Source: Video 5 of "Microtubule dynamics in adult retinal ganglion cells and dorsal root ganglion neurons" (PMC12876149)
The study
The authors culture retinal ganglion cells and dorsal root ganglion (DRG) neurons from the same adult female Sprague-Dawley rats, transfect them with EB3-GFP, which marks growing microtubule plus ends, and film microtubule growth in regrowing neurites. Mitochondria are also labelled, as a check of cell health and organelle transport.

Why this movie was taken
It shows the mitochondrial channel in neurites of DRG neurons, labelled with the live dye MitoTracker Red and shown here in greyscale (bright = mitochondria). Video 4 is the paired EB3-GFP movie. It is a single panel from a spinning disk confocal with a 100x objective. DRG neurons were filmed 1 to 3 days after transfection. The methods give one frame every 3 s for 3 min, but this file has 81 frames, so its exact timing is unsure. No clock or scale bar is visible in the first and last frames.

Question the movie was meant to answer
How are mitochondria arranged in DRG neurites, and do they move, in which directions and how fast?

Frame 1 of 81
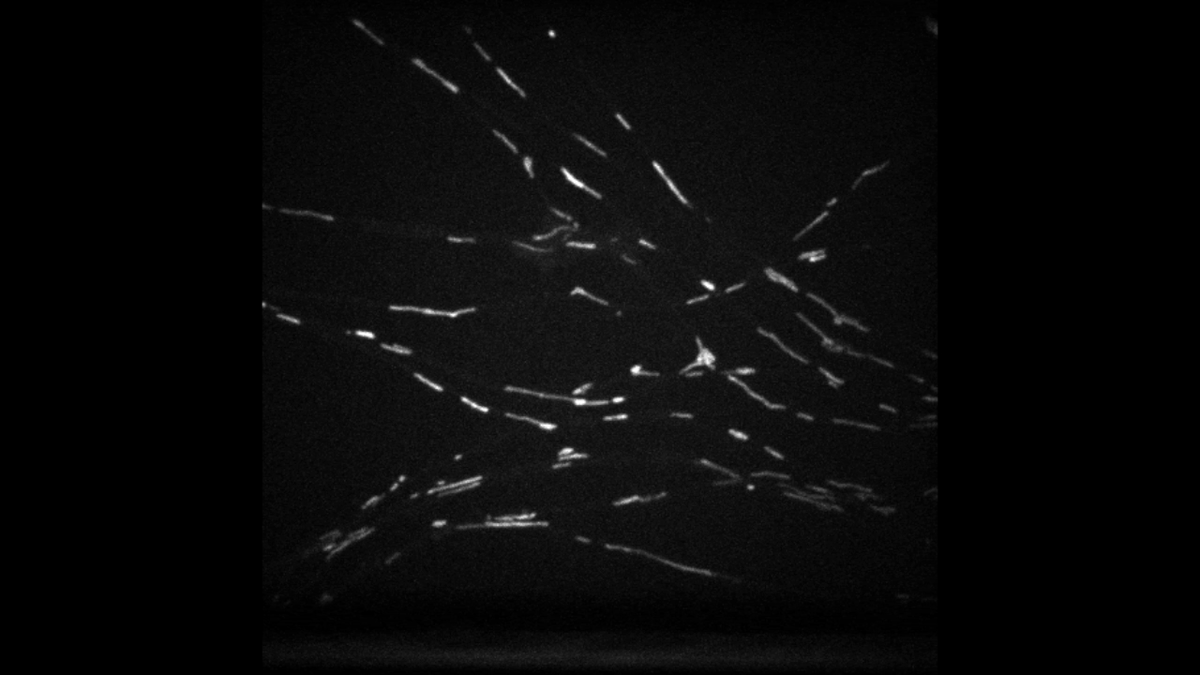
Adult DRG neurons are regrowing a meshwork of thin neurites in culture, and their mitochondria supply ATP and buffer calcium along processes that can extend far from the cell body. Only the mitochondria carry label, so the neurites show up indirectly, as rows of bright rods strung end to end along shared paths that cross and converge. Most mitochondria are separate, elongated rods aligned with the neurite axis, with long dark stretches between them. In some tracts several lie side by side, either in one wider neurite or in bundled neurites. A three-armed cluster near the centre probably sits at a branch point or crossing.

MitoTracker Red loads according to membrane potential, so the bright, unfragmented rods suggest polarised, healthy organelles, although the dye can remain after potential falls. In axons generally, kinesin-1 carries mitochondria toward microtubule plus ends and dynein carries them back, both through Miro and TRAK adaptors, while anchors such as syntaphilin hold many in place. The movie will test which of these mitochondria are moving and which are docked. One frame cannot show that, and with no cell body identifiable here, travel may not be assignable as anterograde or retrograde. Short rods and small dots are the likeliest movers.

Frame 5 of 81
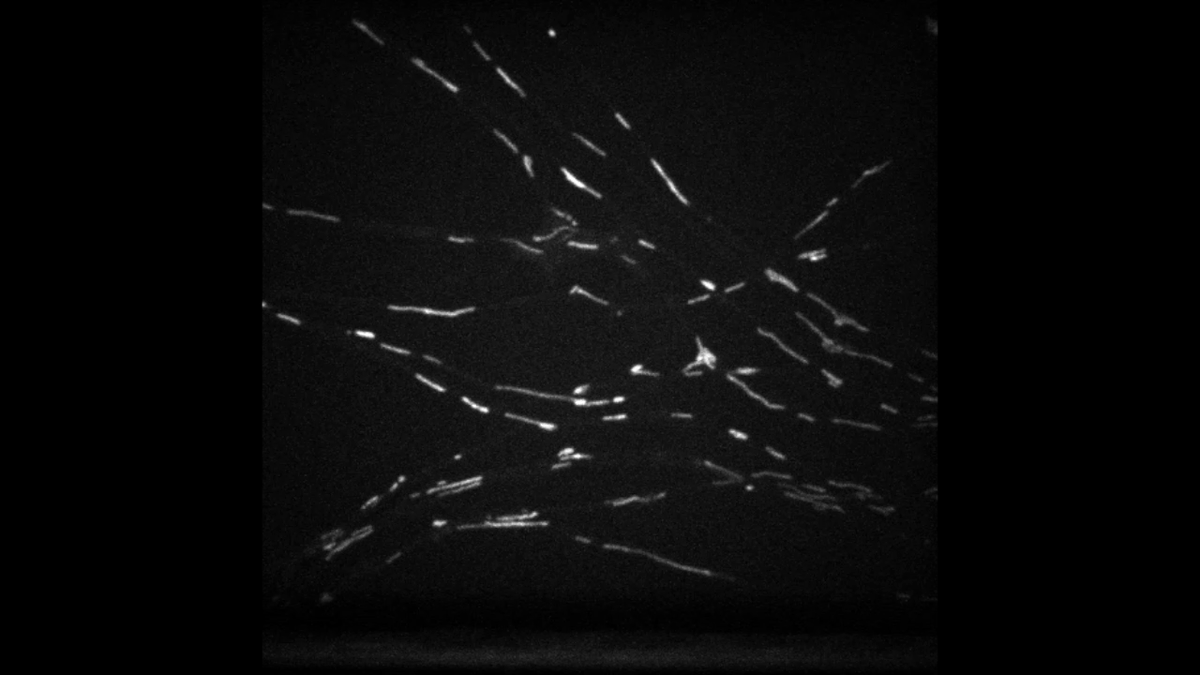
Most mitochondria stay docked while a few move, as expected when only some are engaged with motors at any moment. The clearest mover is a short rod that began beside a longer, stationary mitochondrion in the left-hand tract. It slid past and separated within about two frames, advanced roughly its own length or more toward the centre, then paused. Motor-driven runs broken by stalls would explain this better than diffusion; fission is less likely because the rods already looked doubled.

Along the tract above, one elongated mitochondrion creeps toward the centre while another farther along slides the opposite way. Traffic is therefore bidirectional, though shared paths may hold several neurites, and anterograde and retrograde remain unassigned. A long, thin mitochondrion extends its outer tip while its inner end stays beside a bright, fixed one, either stretching or sliding out from overlap. Contrary to my earlier guess, long rods also move, while the clearest isolated dots have not.

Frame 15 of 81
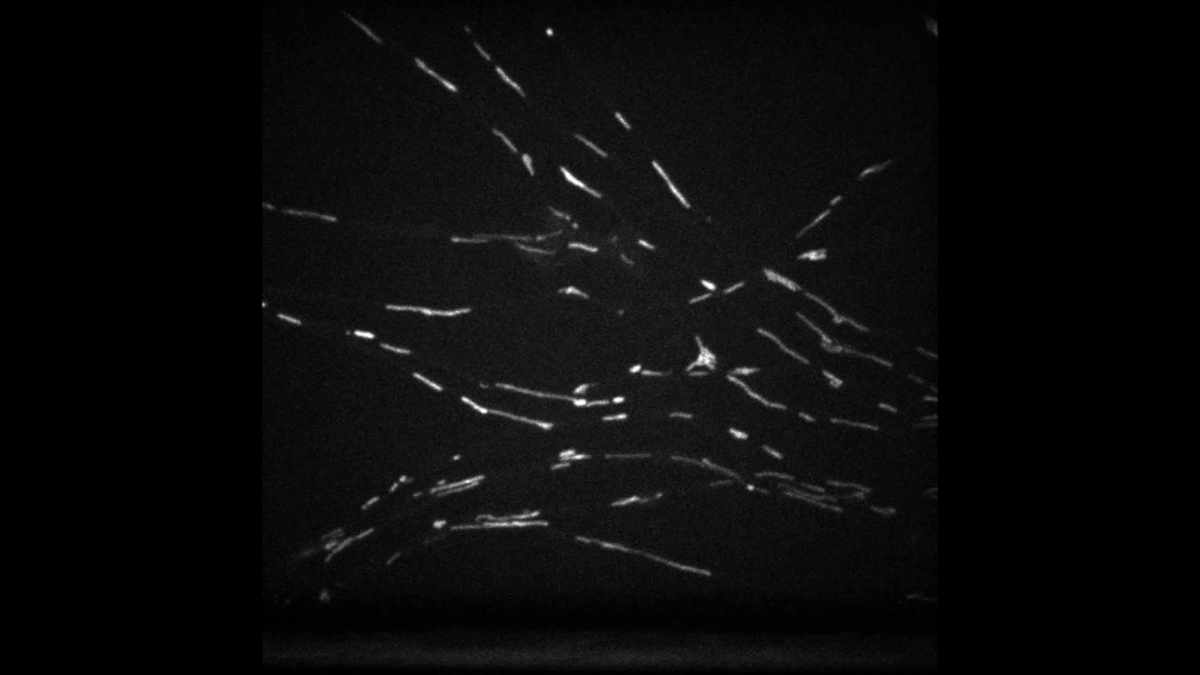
Motors are redistributing a minority of mitochondria while most stay docked. In the lower arc, a long, thin mitochondrion slides out from the right-hand group within about two frames, then slows to a steady creep leftward along its neurite. By now another follows it; this one probably came from farther right around frames 8 to 12 and passed through the docked group. A quick run followed by slow progress suggests changing motor engagement or drag, and shared direction along one path suggests a common track.

In the upper tract, a thin mitochondrion reaches leftward from the central cluster until it meets a docked rod. In the lower row of the left-hand tract, a long mitochondrion extends its outer end to a neighbour, closing a gap. These end-to-end contacts could precede fusion, but contact alone does not show shared membranes or matrix.

In the row above, the long mitochondrion's extended tip has come away as a dot by frame 6, by fission or by an overlapping piece sliding free. The small rod resumes its run toward the centre, pauses beside this dot, then passes it at about frame 13 and lies over the long mitochondrion's end, while the dot stays behind. Farther up, a bent mitochondrion on the neurite crossing the middle creeps leftward at both ends.

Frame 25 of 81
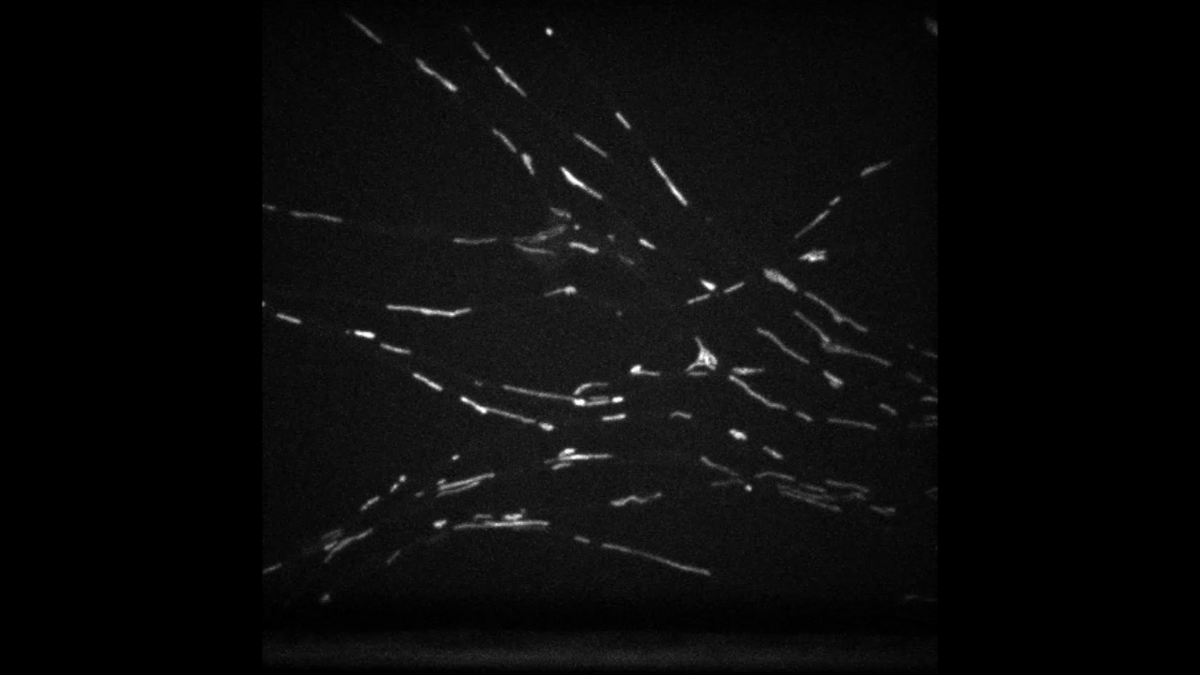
Motors keep redistributing a minority of mitochondria, and the lower arc now shows a moving mitochondrion running into docked ones. The follower runs leftward, briefly forming an almost continuous line with the right-hand group, then its trailing end draws steadily in until it lies beside the stationary cluster. The combined line shortens, so it probably overlaps or bunches there; a docked group may be an obstacle or a stopping point. Another rod leaves the lower-left bundle outward.

On the lowest neurite, a thin mitochondrion also runs leftward. It slides along a long docked one, bridges the gap beyond it around frames 15 to 19, reaches the next docked rod by about frame 23 and merges into its outline. The gap then reappears, so the docked organelles only looked joined while cargo lay across them, and fission is not needed.

Inward traffic continues too. The small rod moves along the long left-hand mitochondrion as a travelling thickening and reaches the bright one at its far end, so traffic remains bidirectional. A fresh gap near the inner tip of the left-hand tract's lower long mitochondrion, opening around frame 24, needs later frames.

In the upper tract, a gap reopens between the thin mitochondrion and the docked rod, so their contact now gives no support for stable fusion.

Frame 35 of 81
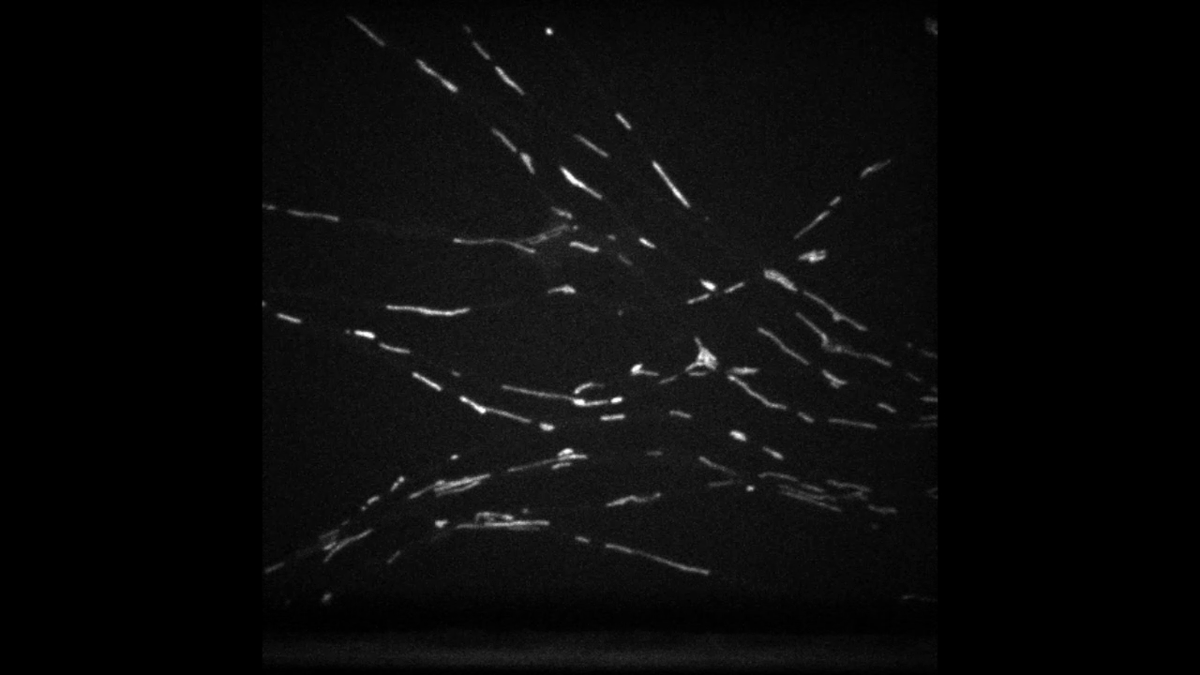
Motors restart mitochondria that had stalled, so the docked group in the lower arc acts as a pause point rather than the end stop I suggested. Within about two frames a thin mitochondrion shoots leftward out of that group and spans the gap to the lower-left bundle as its trailing end draws in. The line then breaks: one part merges into the bundle, and another lags behind, either a second organelle or a fragment. A faint, short mitochondrion follows the same way from the right-hand cluster, so this neurite's visible runs share one direction.

On the left-hand tract, a short, thin mitochondrion slides out past a bright stationary one around frame 27, pauses, then from frame 32 runs the opposite way, toward the three-armed cluster, covering about its own length per frame. It is probably the small rod followed since the start, which has now passed several docked mitochondria. The dot off the long mitochondrion's outer tip jumps the other way, then stops, so it is physically separate.

The gap near the inner tip of the lower left-hand mitochondrion persists, so fission or two overlapping organelles parting fits better than brief thinning. In the upper tract, a second, lower thin mitochondrion now touches the docked rod after the first has withdrawn, so these contacts look reversible.

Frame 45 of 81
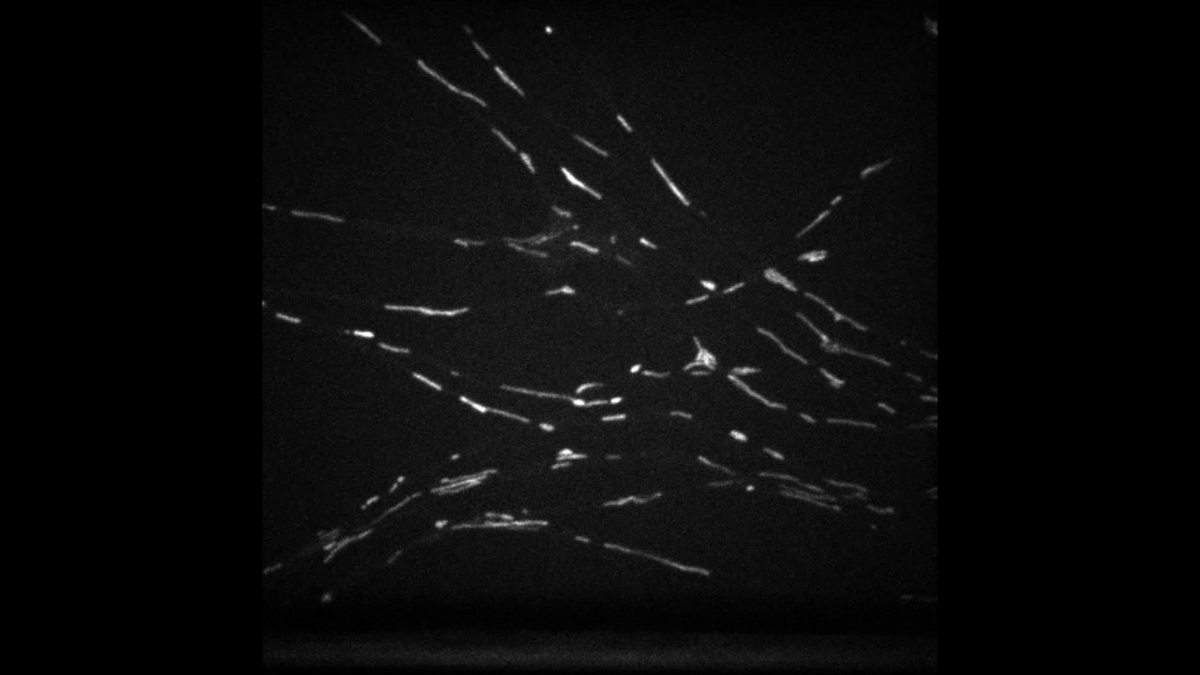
Motors keep passing mitochondria through docked groups, so these groups hold traffic only briefly. In the lower arc, the lagging thin mitochondrion clears the docked group and creeps leftward until it lies within the lower-left bundle. Meanwhile another long one slides out of the bundle's far side in the same direction. The faint short mitochondrion also continues leftward, slowly.

The mitochondrion heading for the three-armed cluster reaches it by frame 36 and can no longer be distinguished. Nearer that cluster, a thin mitochondrion that began attached to a different bright, fixed one slides away from it by frame 40, returns, and parts again at frames 43 to 45. Back-and-forth steps like these fit opposing motors or an elastic tether better than committed transport.

In the upper tract, the lower thin mitochondrion pulls back inward and the gap to the docked rod reopens, further evidence against stable fusion. In the upper-left tract, a long mitochondrion, steady until about frame 41, lengthens by more than half by frame 45 as its thin inner end advances and its outer end stays almost fixed. This may be motor-driven stretching or a hidden partner sliding out; later separation would favour the latter.

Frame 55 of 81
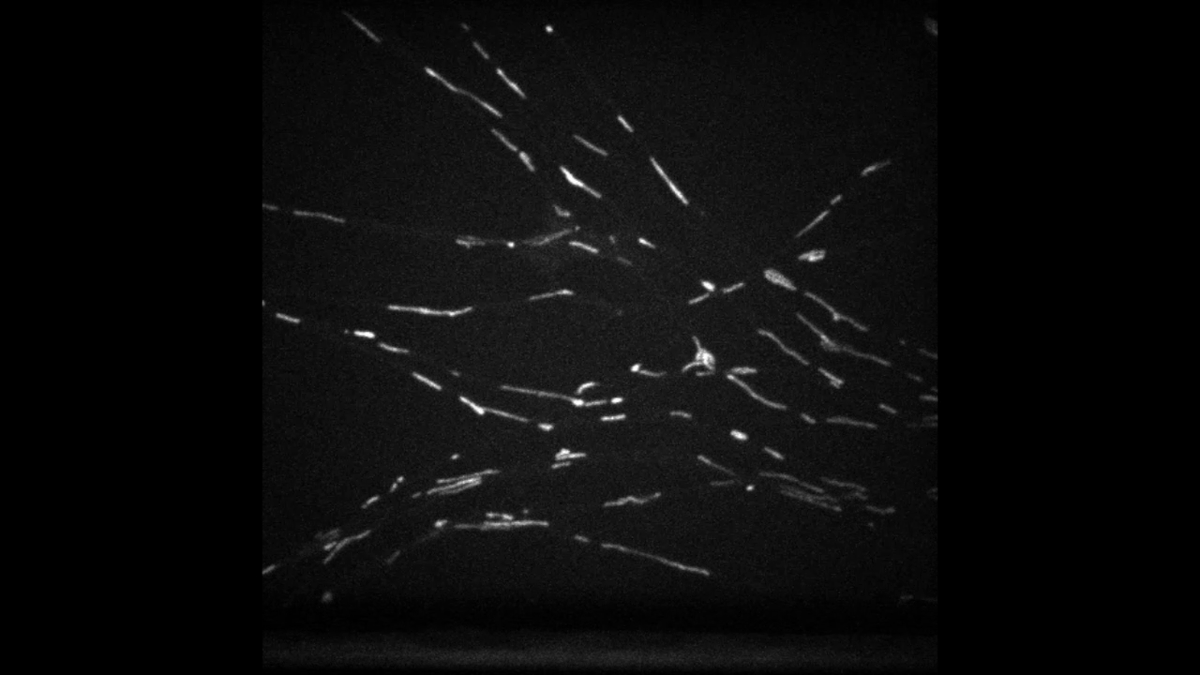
Motors carry cargo through the docked sites without a lasting stop. In the lower arc, the faint short mitochondrion becomes hidden among the docked group, emerges on its far side by frame 50, then runs quickly into the lower-left bundle. The long mitochondrion that was leaving that bundle clears the next gap within about two frames and joins the group beyond. Both keep the arc's leftward direction.

Elsewhere, net movement is slower or reverses. In the upper-left tract, the long mitochondrion's outer end now follows its inner tip and no partner separates, favouring one organelle pulled from its leading end and then dragged along. The second traveller on the neighbouring neurite slides back to touch its bright partner, perhaps through a switch in motor dominance or elastic recoil.

In the upper tract, a thin mitochondrion leaves the cluster around frames 52 to 55 and reaches the docked rod. A bright spot at its trailing end may be bunching or overlap. Most other mitochondria stay docked.

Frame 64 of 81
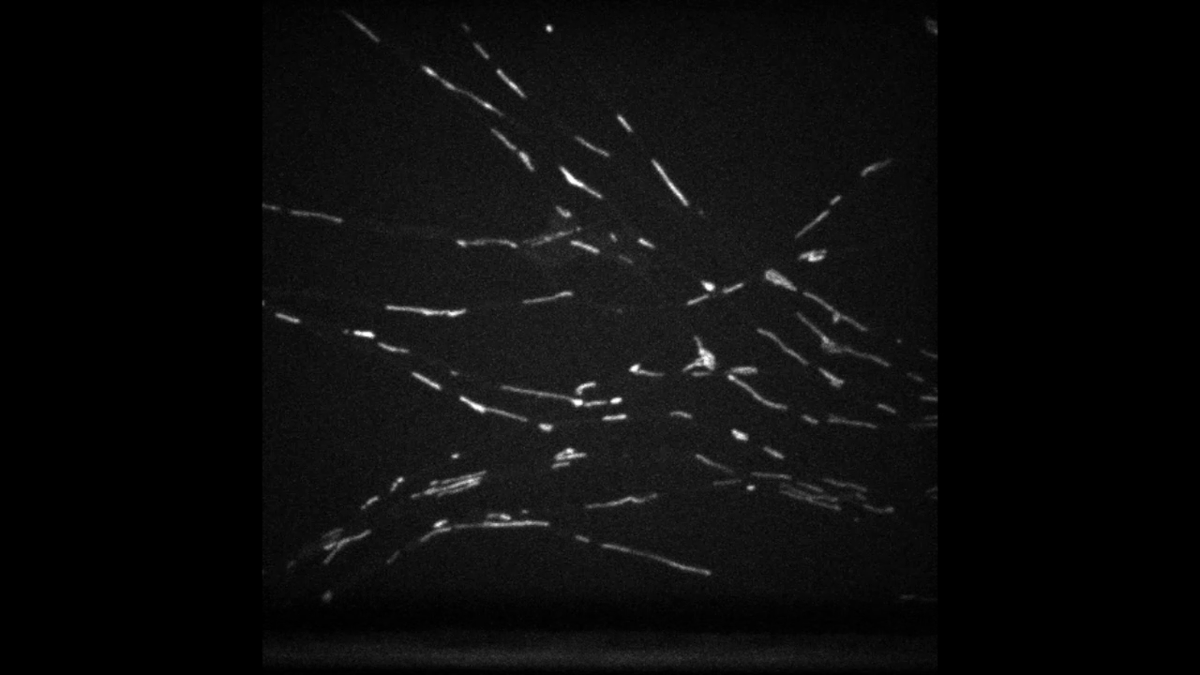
Motors are now mostly lengthening and creeping mitochondria rather than driving long runs, and most organelles stay docked. Below the arc, a thin mitochondrion slides leftward along a long stationary one, meets the docked bright spot by about frame 59 and reaches past it. The step between the two seen at frame 57 favours a separate overlapping organelle sliding out over stretching. On the neurite just above, by contrast, a kinked mitochondrion extends its left tip while its right end barely follows, as expected if motors pull mainly on one end and drag or tethers hold the other.

In the lower arc, the latest arrival creeps deeper into the lower-left bundle, and a thin mitochondrion edges out of the right-hand group toward it. The rod at the far lower left is gone by frame 64, probably carried out of view.

In the upper tract, the trailing bright spot spreads into a continuous line with the docked rod, favouring bunching or overlap that relaxed; contact still does not prove fusion.

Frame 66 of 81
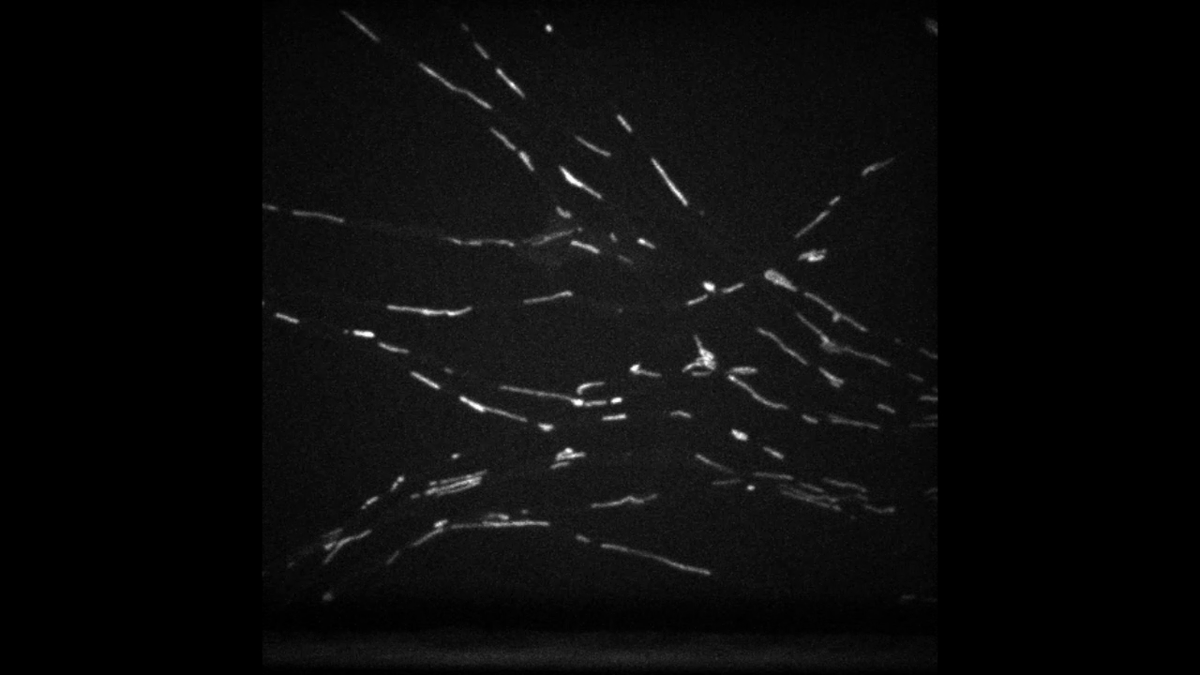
Motors are shifting or stretching mitochondria over short distances, with no long runs, and most organelles stay docked. In the upper-left tract, the long mitochondrion reverses: its inner end draws back sharply by frame 65 while its outer end edges outward, so its earlier inward creep was not committed transport. The kinked mitochondrion below the lower arc likewise withdraws its recently extended left tip while its right end stays nearly fixed. Recoil after motors let go, or opposing motors gaining the upper hand, could explain either.

In the upper tract, by contrast, the thin mitochondrion reaches farther left with its inner end almost still, and its bright tip thins, as if bunched length is being pulled out. A curved mitochondrion near the centre extends its free tip toward the three-armed cluster, while the thin one below the arc keeps creeping leftward past its docked partner.

At the outer edge of the lower-left bundle, a short piece stands apart, as it has since the first frame except when the bundle's tip or passing cargo covered the gap, so it is probably a docked neighbour rather than a new fission product.

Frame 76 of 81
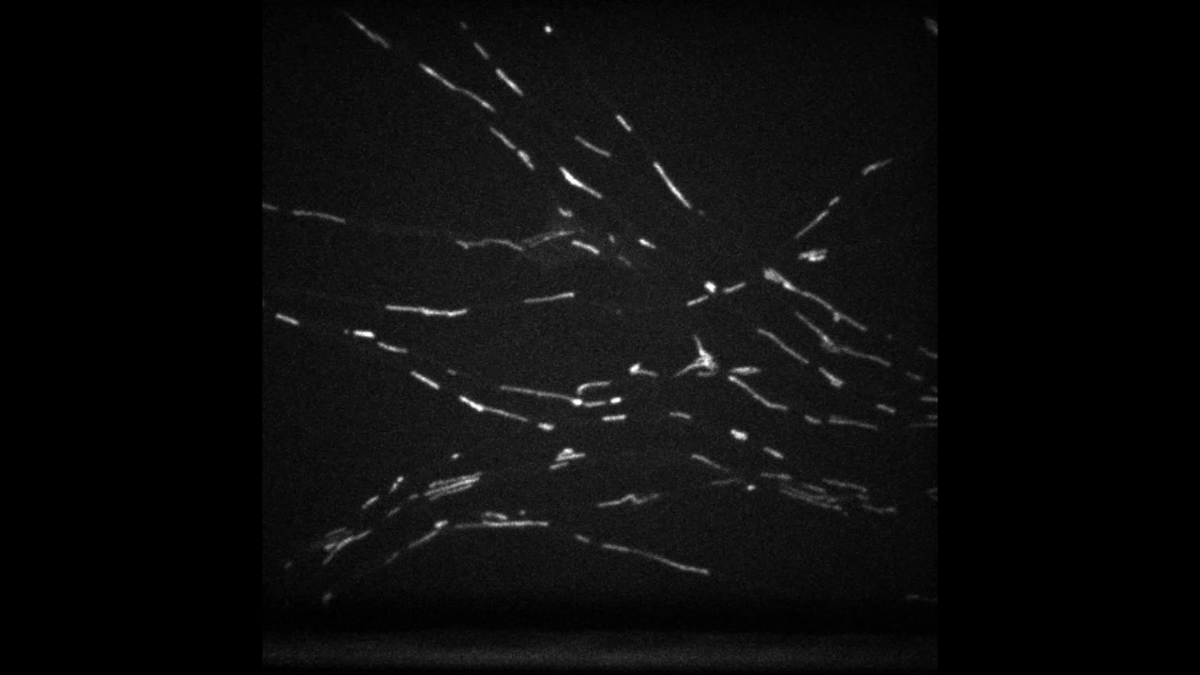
Motors, or tension stored in stretched organelles, keep making short, mixed-direction adjustments, and some hidden partners now separate. Below the lower arc, the thin mitochondrion has crept far enough leftward for a gap to open behind the docked bright spot, while the long partner's far end stays put, supporting two overlapping organelles. At the outer edge of the lower-left bundle, a short mitochondrion slips out past the short docked piece by frame 75 and lies farther along the neurite at frame 76. The docked piece stays in place, so this is a separate mover leaving the bundle rather than a fragment of that piece.

In the upper tract, the thin mitochondrion reverses and creeps inward at both ends, closing on its neighbour, so its latest leftward reach was not sustained. The kinked mitochondrion also drifts back, right end included, which argues against pure tip recoil. The three-armed cluster's left arm lengthens late in the interval.

Right of centre, a long mitochondrion now meets the broad bright one beside it; fusion is possible but unproven. Most others stay docked.

